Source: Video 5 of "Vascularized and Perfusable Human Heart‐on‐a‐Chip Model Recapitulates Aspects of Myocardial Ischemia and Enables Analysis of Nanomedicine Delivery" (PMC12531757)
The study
The authors co-culture human iPSC-derived cardiomyocytes, cardiac fibroblasts and cardiac microvascular endothelial cells in fibrin gel in a microfluidic chip, expose it to the vasoconstrictors angiotensin II and phenylephrine (AngII/PE) to model myocardial ischemia, and test liposomes carrying a cardiac homing peptide and the drug Alamandine (CHP-Lip/Alam).

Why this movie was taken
To follow spontaneous activity in an AngII/PE-exposed chip given CHP-Lip/Alam (500 µg/mL total lipid) daily for 7 days. Cardiomyocytes express the calcium indicator GCaMP6f (green, brighter when calcium rises); other cell types are not labelled. Wide-field fluorescence of the myocardial channel. Four panels: day 0 (baseline, top left), day 1 (top right), day 4 (bottom left), day 7 (bottom right), played together. Printed clock runs 00:00 to 00:29, apparently seconds; 300 frames, about 0.1 s each. Scale bars 300 µm.

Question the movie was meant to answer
What are the timing, strength and regularity of the cardiomyocytes' spontaneous calcium signals on each day, and do they differ between days?

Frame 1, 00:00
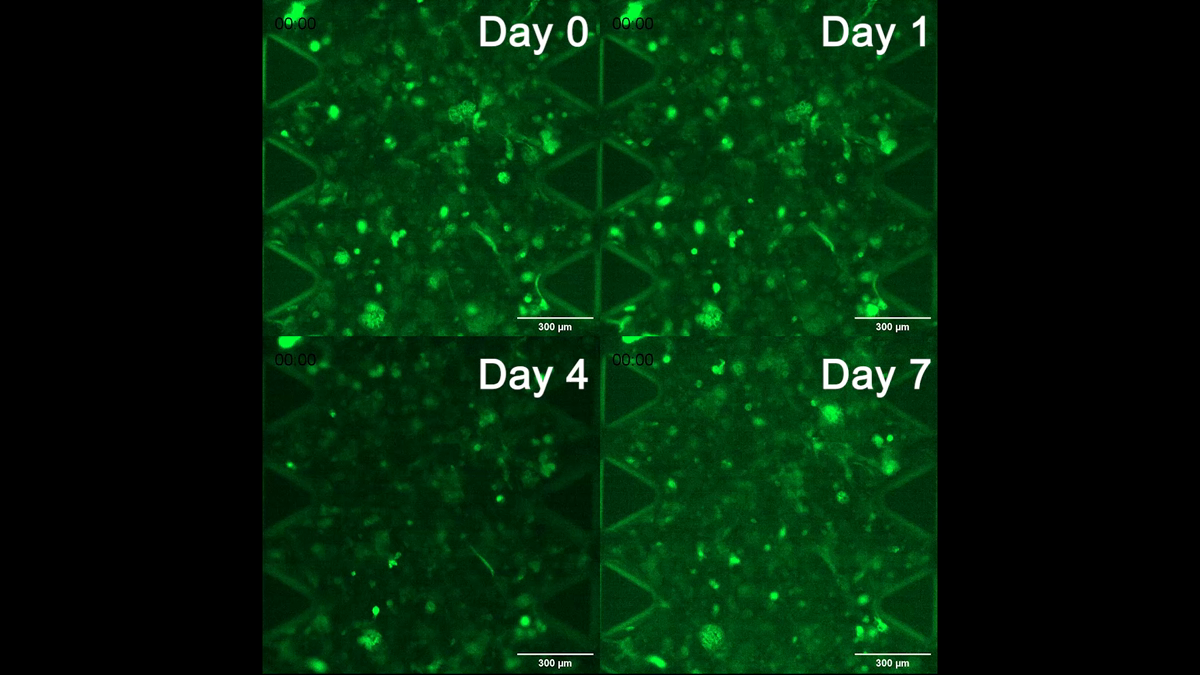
This is a small piece of engineered human heart muscle: iPSC-derived cardiomyocytes in fibrin gel between the posts of a microchannel, sharing the gel with unlabelled fibroblasts and endothelial cells. In a beating cardiomyocyte, each action potential opens L-type calcium channels, and the entering calcium releases more from the sarcoplasmic reticulum. GCaMP6f brightens as this calcium drives contraction, then dims as SERCA and the sodium-calcium exchanger clear it. Immature iPSC-derived cells can pace themselves, and gap junctions let contacting cells fire together. Angiotensin II and phenylephrine act on Gq-coupled receptors, which can disturb calcium handling; the liposomal Alamandine, if this is the treated chip, is meant to counter that injury.

The cardiomyocytes lie mostly as scattered, rounded cells, with a few elongated ones and several multicellular clusters about 100 µm across. Recurring landmarks, such as the thin elongated cell and the lower cluster, show that much the same tissue is followed and that these structures persist to day 7. Day 4 is dimmer overall, but even its cell-free posts are dim, so exposure or background contributes; lower resting calcium, less indicator or cell loss could add to it. A single frame cannot separate a cell in mid-transient from one that is steadily bright through high expression or calcium overload, so rhythm and coupling remain open.

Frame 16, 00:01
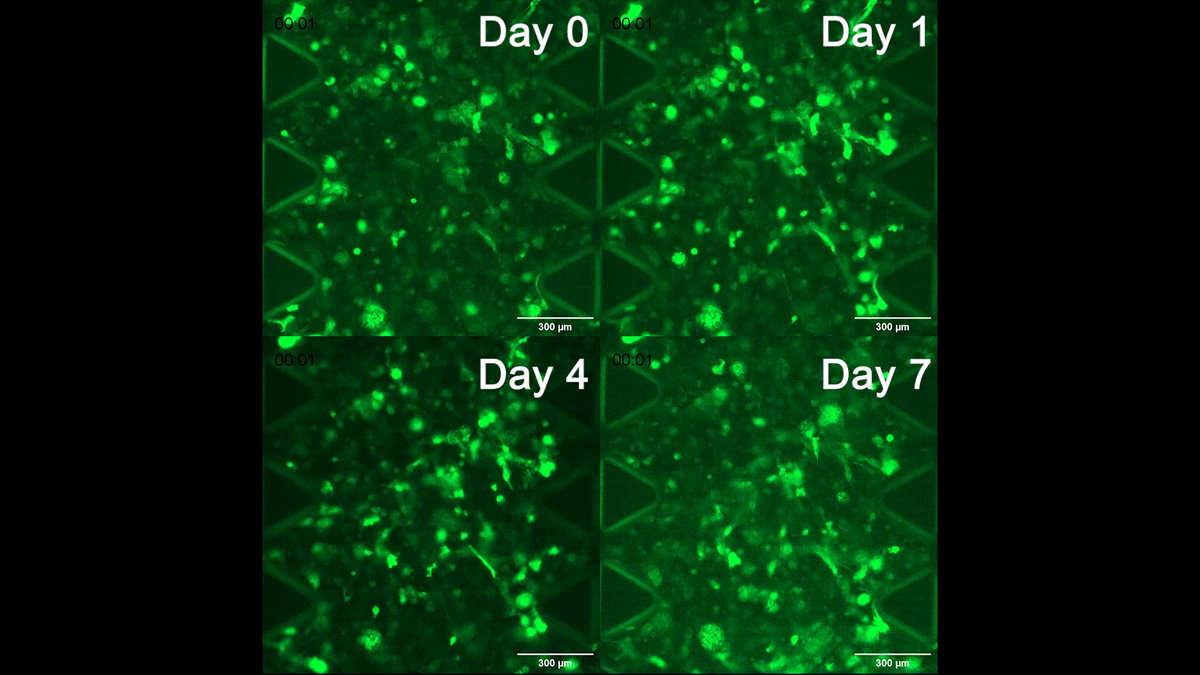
The cardiomyocytes have fired calcium transients that recruit one region after another in all four recordings. On days 0 and 1 the cells beside a left-hand post brighten first, near 1 s, and the upper-left and upper-central tissue follow a few tenths of a second later. That order suggests action potentials passing from cell to cell through gap junctions. The pace, roughly 1 to 2 mm/s, is faster than typical calcium waves carried by diffusing messengers but far below the roughly 50 mm/s reported for stem-cell-derived cardiomyocyte cultures [PMC9031673], probably because sparse cells connect here by winding paths.

Day 4 starts at two separate places: the left-hand group near 0.4 s and cells along the lower right post near 0.8 s, while the tissue between them and the centre wait until 1.0 to 1.1 s. Two pacemaker foci, or a second entry point, explain this better than one wave crossing the field. On day 7 the lower tissue lights first, suggesting another pacing site or route.

On day 0, several rounded cells bright at the start have dimmed, so not every cell follows this wave. Day 4 stays the dimmest even in mid-beat, so its dimness is not just a quiet interval, but much the same cells fire, which argues against major cell loss.

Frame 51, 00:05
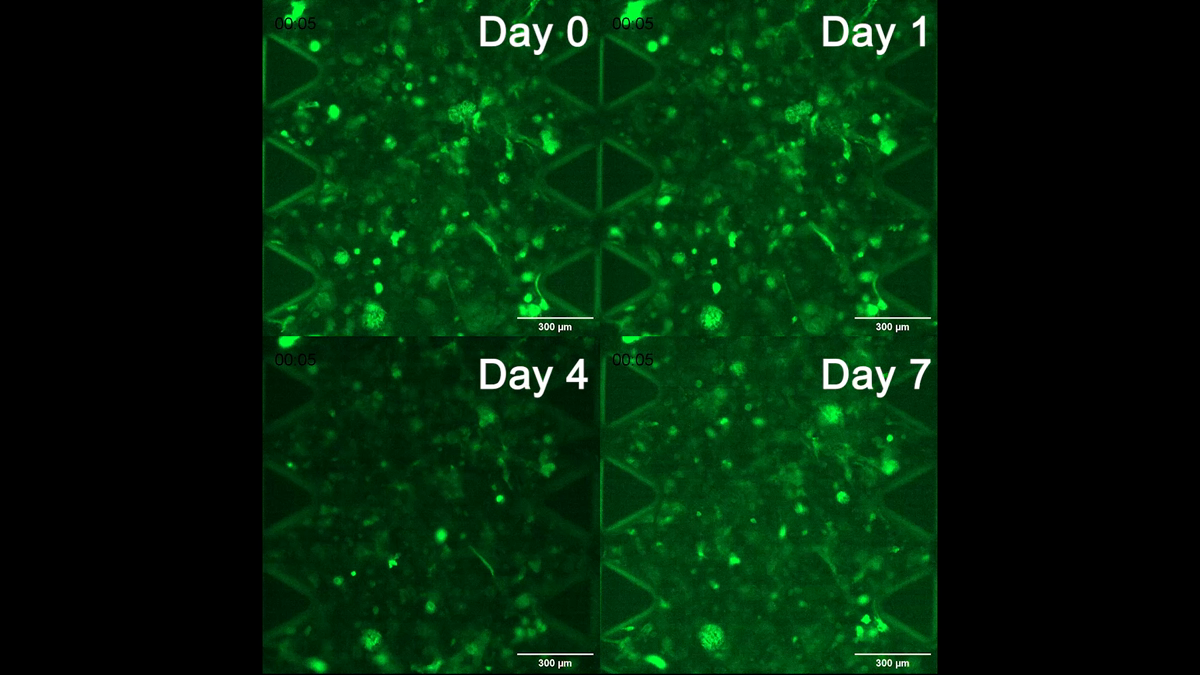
The coupled cardiomyocytes finish one slow beat and return to rest in all four recordings. On day 0, the wave reaches the central cluster and the elongated cell's neighbourhood by about 2 s. Calcium then falls over roughly 2 s, with the left-hand group, which fired first, dimming early. Recruitment is quick and recovery slow; the decay outlasts GCaMP6f's own off-rate, so calcium removal is probably slow, as in other immature iPSC-derived cardiomyocytes with limited SERCA activity. Day 4 recovers earlier mainly because its wave began earlier. No second field-wide wave follows by 5 s, so the pause between beats is long, though regularity cannot yet be judged.

Some cells keep their own rhythm. On day 0, a rounded cell near the upper left post brightens as the wave fades, and a granular upper cluster follows near 5 s; on day 1 this cluster is also bright late. They are probably poorly coupled to the main network and pace themselves, although spontaneous sarcoplasmic reticulum release could look similar.

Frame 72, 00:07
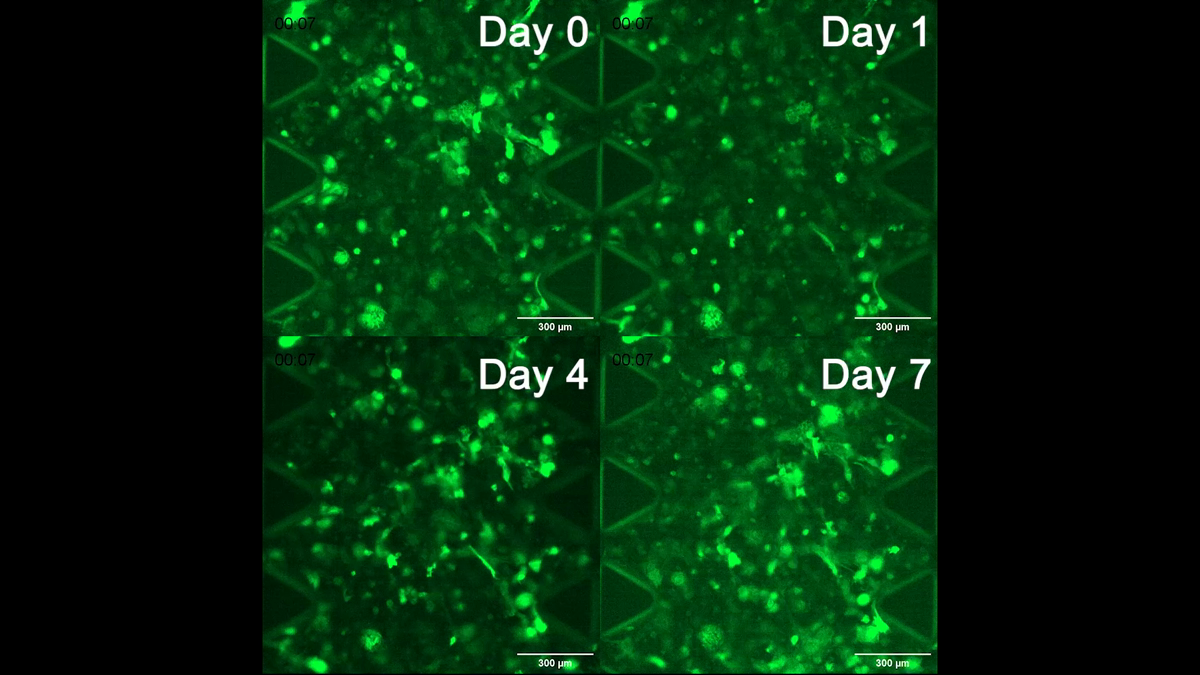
A second beat is sweeping the cardiomyocyte network on days 0, 4 and 7, about 5 to 6 s after the first, or roughly 10 beats per minute. On days 0 and 4, the cells beside the left-hand post lead again near 6.5 s. On day 0 excitation passes to the upper-left and then the upper-central tissue, while much of the lower tissue is still waiting. On day 4 the lower tissue and elongated cell fire before the upper region. Day 7 again starts low, then recruits the centre and upper right. These repeated leading sites support stable pacemaker foci, although one interval cannot establish regularity.

Day 1 has not fired a second network beat, so its interval is longer; only a lower-left group brightens locally. Independent cells persist: on day 4 a central rounded cell dims before the wave, and on day 7 the granular upper cluster brightens ahead of its neighbours, probably through weak coupling.

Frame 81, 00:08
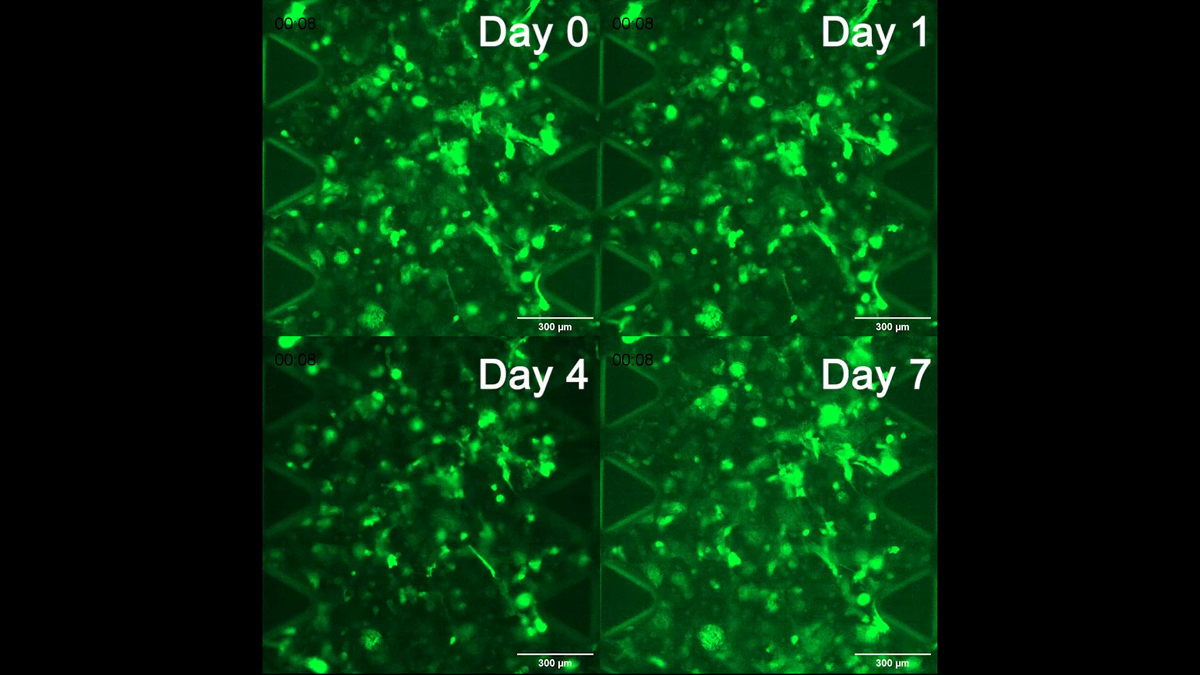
The day 1 network now fires its second beat, and it runs the opposite way from its first. The tissue by the lower right post and the thin elongated cell brightens first, at 7.2 to 7.4 s, followed by the lower clusters, then the centre and upper right by about 7.7 s. The left-hand post cells, which led before, fire only near 8 s, about 7 s after their last firing. The lower tissue itself waited just 5.8 s, close to the other days' cycle. Probably the left-hand focus paused or slowed, and a lower pacemaker reached threshold on its own schedule and captured it, so the leading site on day 1 is not fixed. A changed entry route from outside the field could look similar.

On day 0, the wave reaches the lower tissue and elongated cell nearly a second after the left-hand cells, which are already dimming: the same gradual top-to-bottom recruitment as in the first beat. Day 4 is clearing calcium throughout. On day 7 the early lower tissue fades while upper regions stay high. Its granular lower cluster has fired at about 1.2, 4.3 and 7.5 s, a 3 s rhythm of its own that is faster than the network's.

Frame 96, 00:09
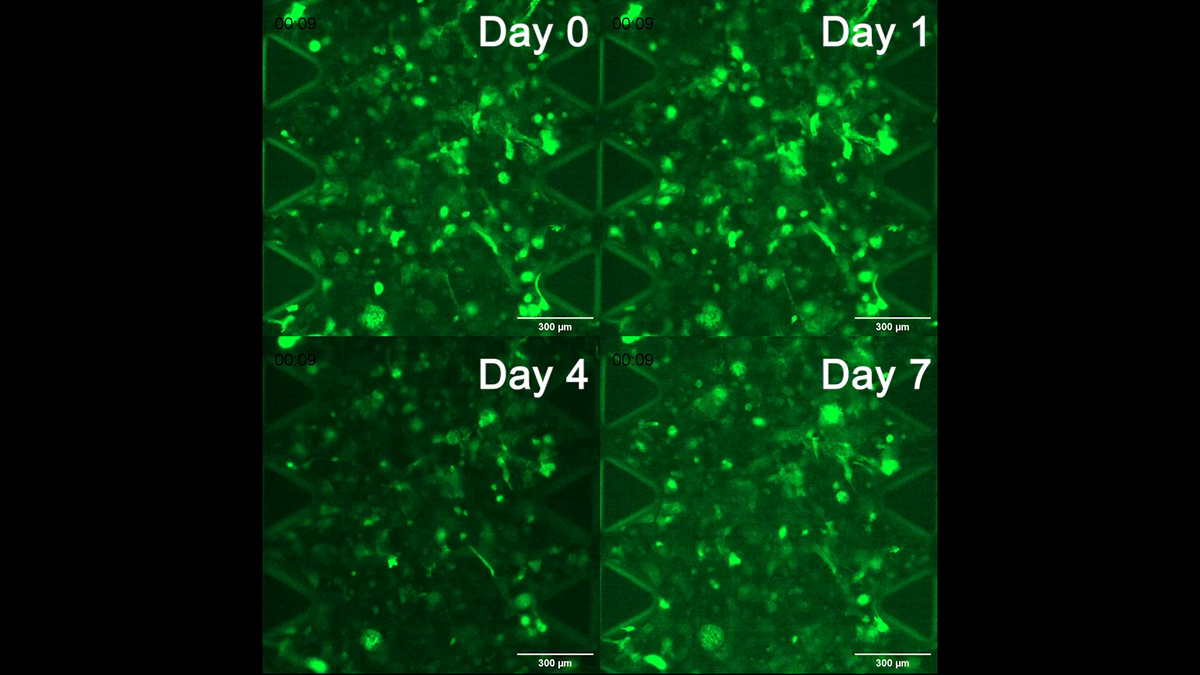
The cardiomyocyte network is now clearing calcium from its second beat, staggered by when each day fired. Day 4 is nearly at rest, days 0 and 7 have lost most of the signal in their central and upper tissue, and day 1, which fired last, is only starting to dim. The decline again takes a second or two, consistent with slow calcium removal.

Some cells fire against this decline. On days 0 and 7 a lower-left group of elongated cells brightens together near 8.9 s, and on day 7 a rounded cell right of centre lights as its neighbours dim. On day 1, cells in that lower-left area fired before the network, so this probably is a semi-independent group rather than the tail of the wave. On day 0 the rounded cell by the upper left post rises late again, as after the first beat. That weakens the earlier reading of a free rhythm: delayed, weak coupling fits too, though two cycles cannot decide.

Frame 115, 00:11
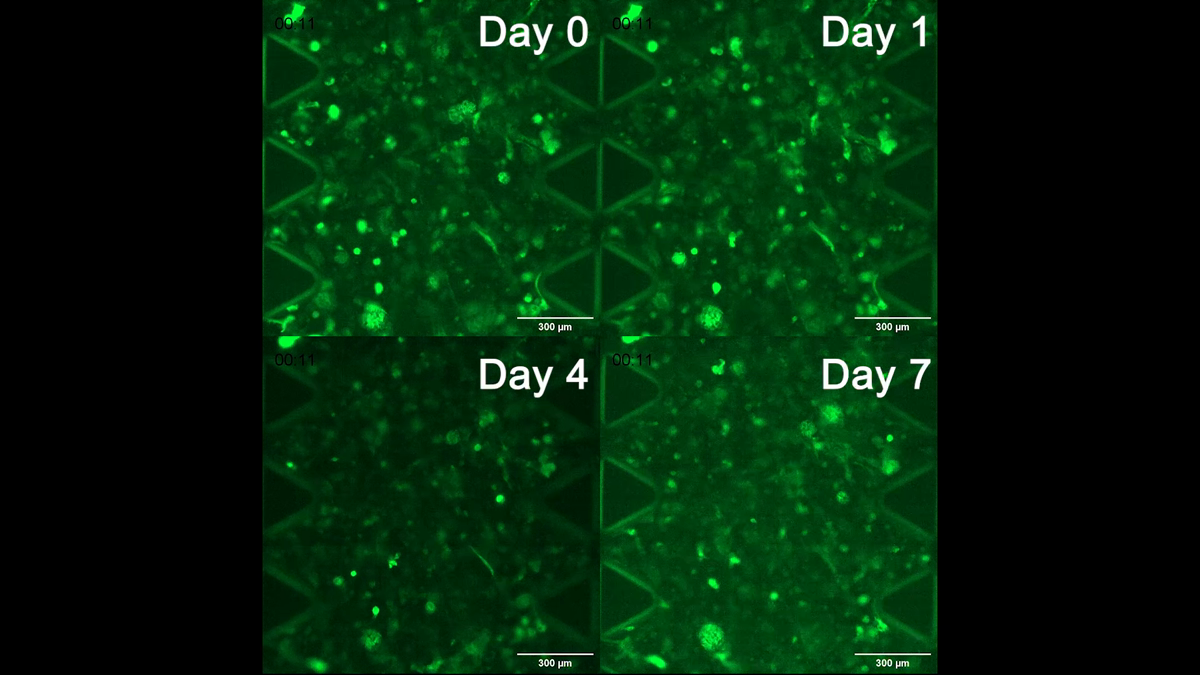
The main cardiomyocyte network is in its rest phase on all four days, with no third field-wide beat by the end of this interval. Day 1, which fired last, takes about 3 s to lose most of its calcium signal, so clearance there is slower than the second or two noted earlier.

Meanwhile, isolated cells and clusters fire out of step. On day 1 the lower granular cluster rises near 10.1 s, followed by a rounded cell by the lower left post and a droplet-shaped cell near 10.7 s. This cluster is a fast local pacemaker: it has fired about every 3 s on days 1 and 7 and every 2.6 to 2.7 s on days 0 and 4, roughly twice the network's rate. It does not drive the network, so its coupling must be too weak to pass its rhythm on. A similarly placed droplet-shaped cell brightened near 10 s on day 4, and was already bright on day 0.

On day 0 the right half of the upper granular cluster rises again about 6.1 s after its previous late rise, somewhat longer than the network's 5.4 to 5.6 s. A similar intrinsic rhythm therefore fits at least as well as delayed coupling.

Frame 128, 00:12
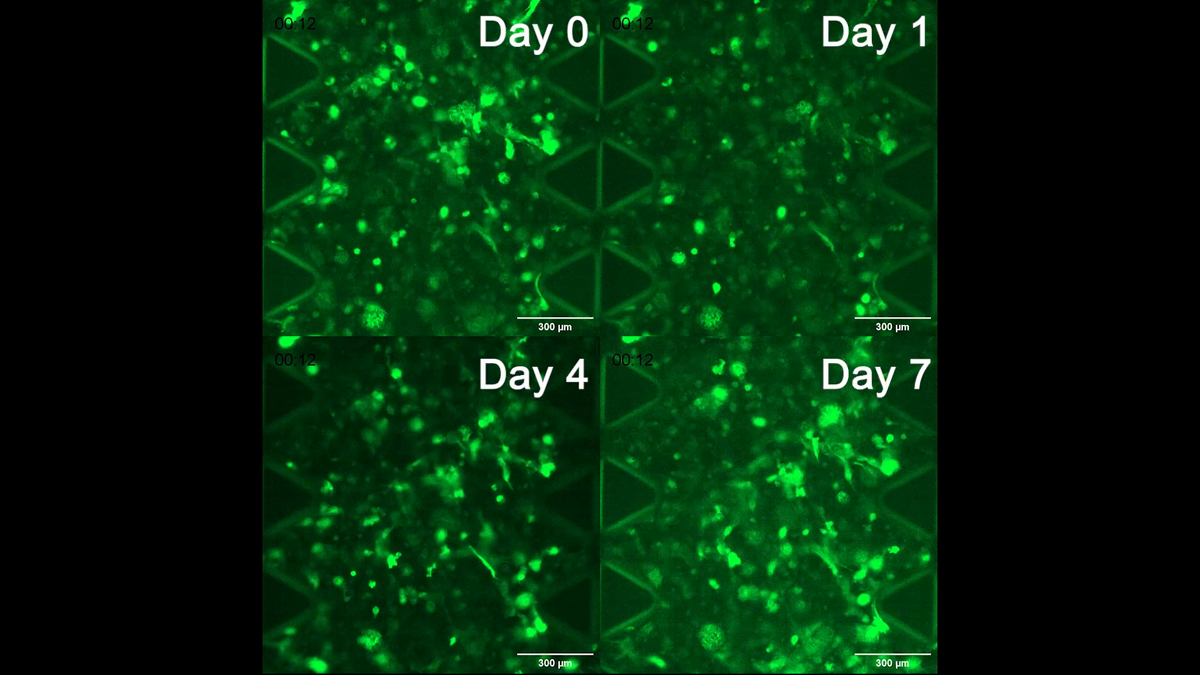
The main cardiomyocyte network fires its third beat on days 0, 4 and 7, again about 5.5 s after the second. Two similar intervals suggest a fairly regular rhythm of 10 to 11 beats per minute. Day 0 keeps its route: cells beside the left-hand post rise just after 12 s, then the upper-left and upper-central tissue, with the lower region still waiting. Day 7 again starts low and recruits the centre, then the upper tissue. On day 4 the lower tissue and elongated cell are now at least as early as the left-hand group, so that focus may not lead every beat.

Day 1 is still in its rest phase, with local firing in a central rounded cell and a lower-right cluster. A similarly placed central cell brightens a few tenths of a second before the wave on days 4 and 7. It could be a local trigger, but on day 1 no network beat has followed yet, so independent pacing seems likelier.

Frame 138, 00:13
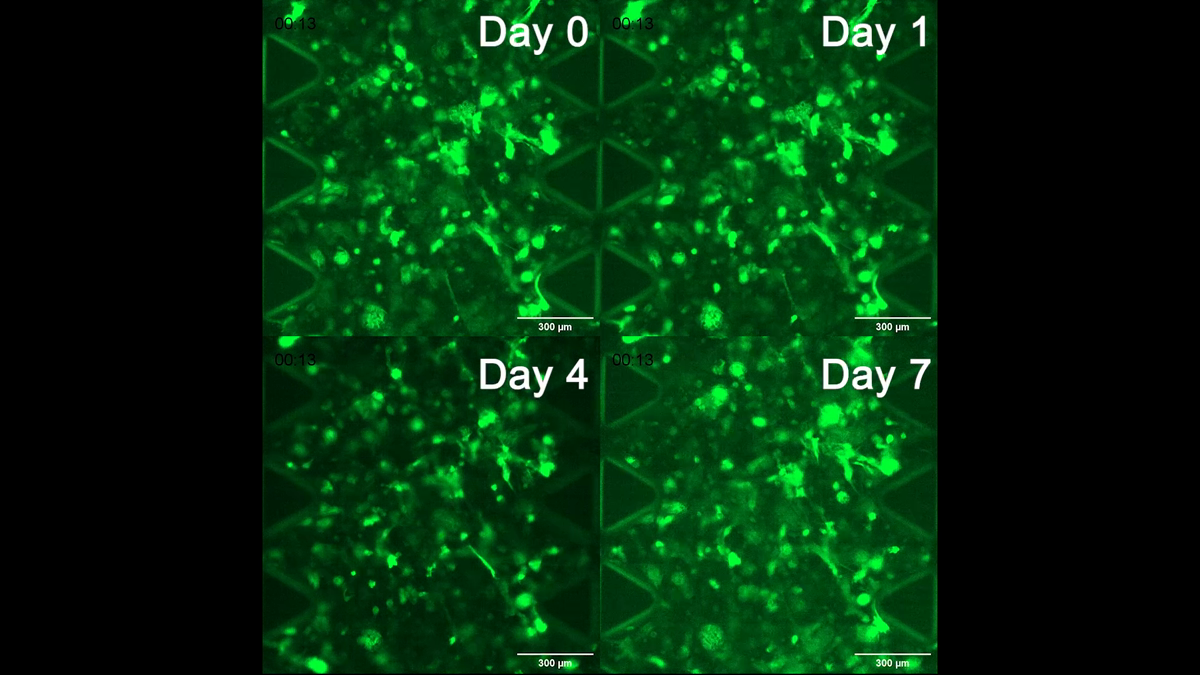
The day 1 network has fired its third beat and repeats the lower-first route of its second. The cells along the lower right post and the thin elongated cell rise at 13.0 to 13.1 s, then the lower-central tissue, then the centre and upper right by about 13.4 s. The lower tissue has now waited 5.8 and 5.7 s between its beats, so its cycle is steady and close to the other days'; only the left-hand cells had the long first interval. A lower pacemaker, or an entry point just outside the field, probably now leads there.

The early central rounded cell lies beside that leading tissue, yet it has fired near 1.5, 5.3, 9.0 and 12.6 s, about every 3.7 s. It fires between network beats as well as just before this one, so it most likely paces itself and its nearness to this beat is chance.

On day 0 excitation again reaches the lower tissue and elongated cell last, as the left-hand cells dim. On day 7 the left-hand post cells brighten only now, making them late followers rather than leaders. Day 4 is slowly clearing calcium.

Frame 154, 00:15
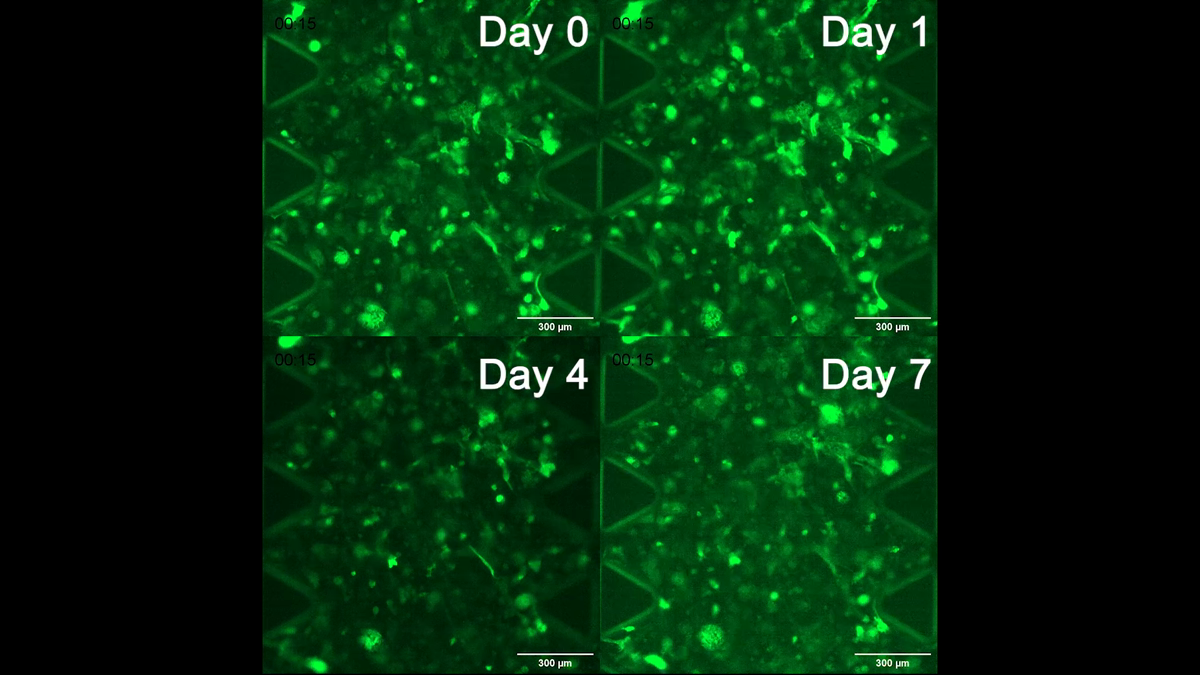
The cardiomyocyte network is clearing calcium from its third beat on all four days, and no fourth wave has begun. Day 4 is nearly at rest and day 7 has lost most of its central and upper signal. On day 0 the upper-left tissue has faded while the lower, last-recruited cells stay high. Day 1, which fired last, remains the brightest, consistent with both its delay and its slower clearance.

The late cells return, but not all in step. On day 0 the rounded cell by the upper left post rises near 14.3 s, its third appearance, with each rise 1.2 to 1.5 s after the network's. That fits weak, delayed coupling, but on day 1 the same cell waited 6.6 s between firings and slipped later against the network, so an intrinsic rhythm remains likely. On day 7 the lower-left group fires near 14.7 s, again 6 s after its previous firing while the network repeats every 5.5 s. Its lag has grown from about 1.2 to 2.1 s, as expected of a separate, slower pacemaker. The lower granular cluster on day 7 fires again on its 3 s rhythm, and a rounded cell right of centre on day 4 brightens as its neighbours dim.

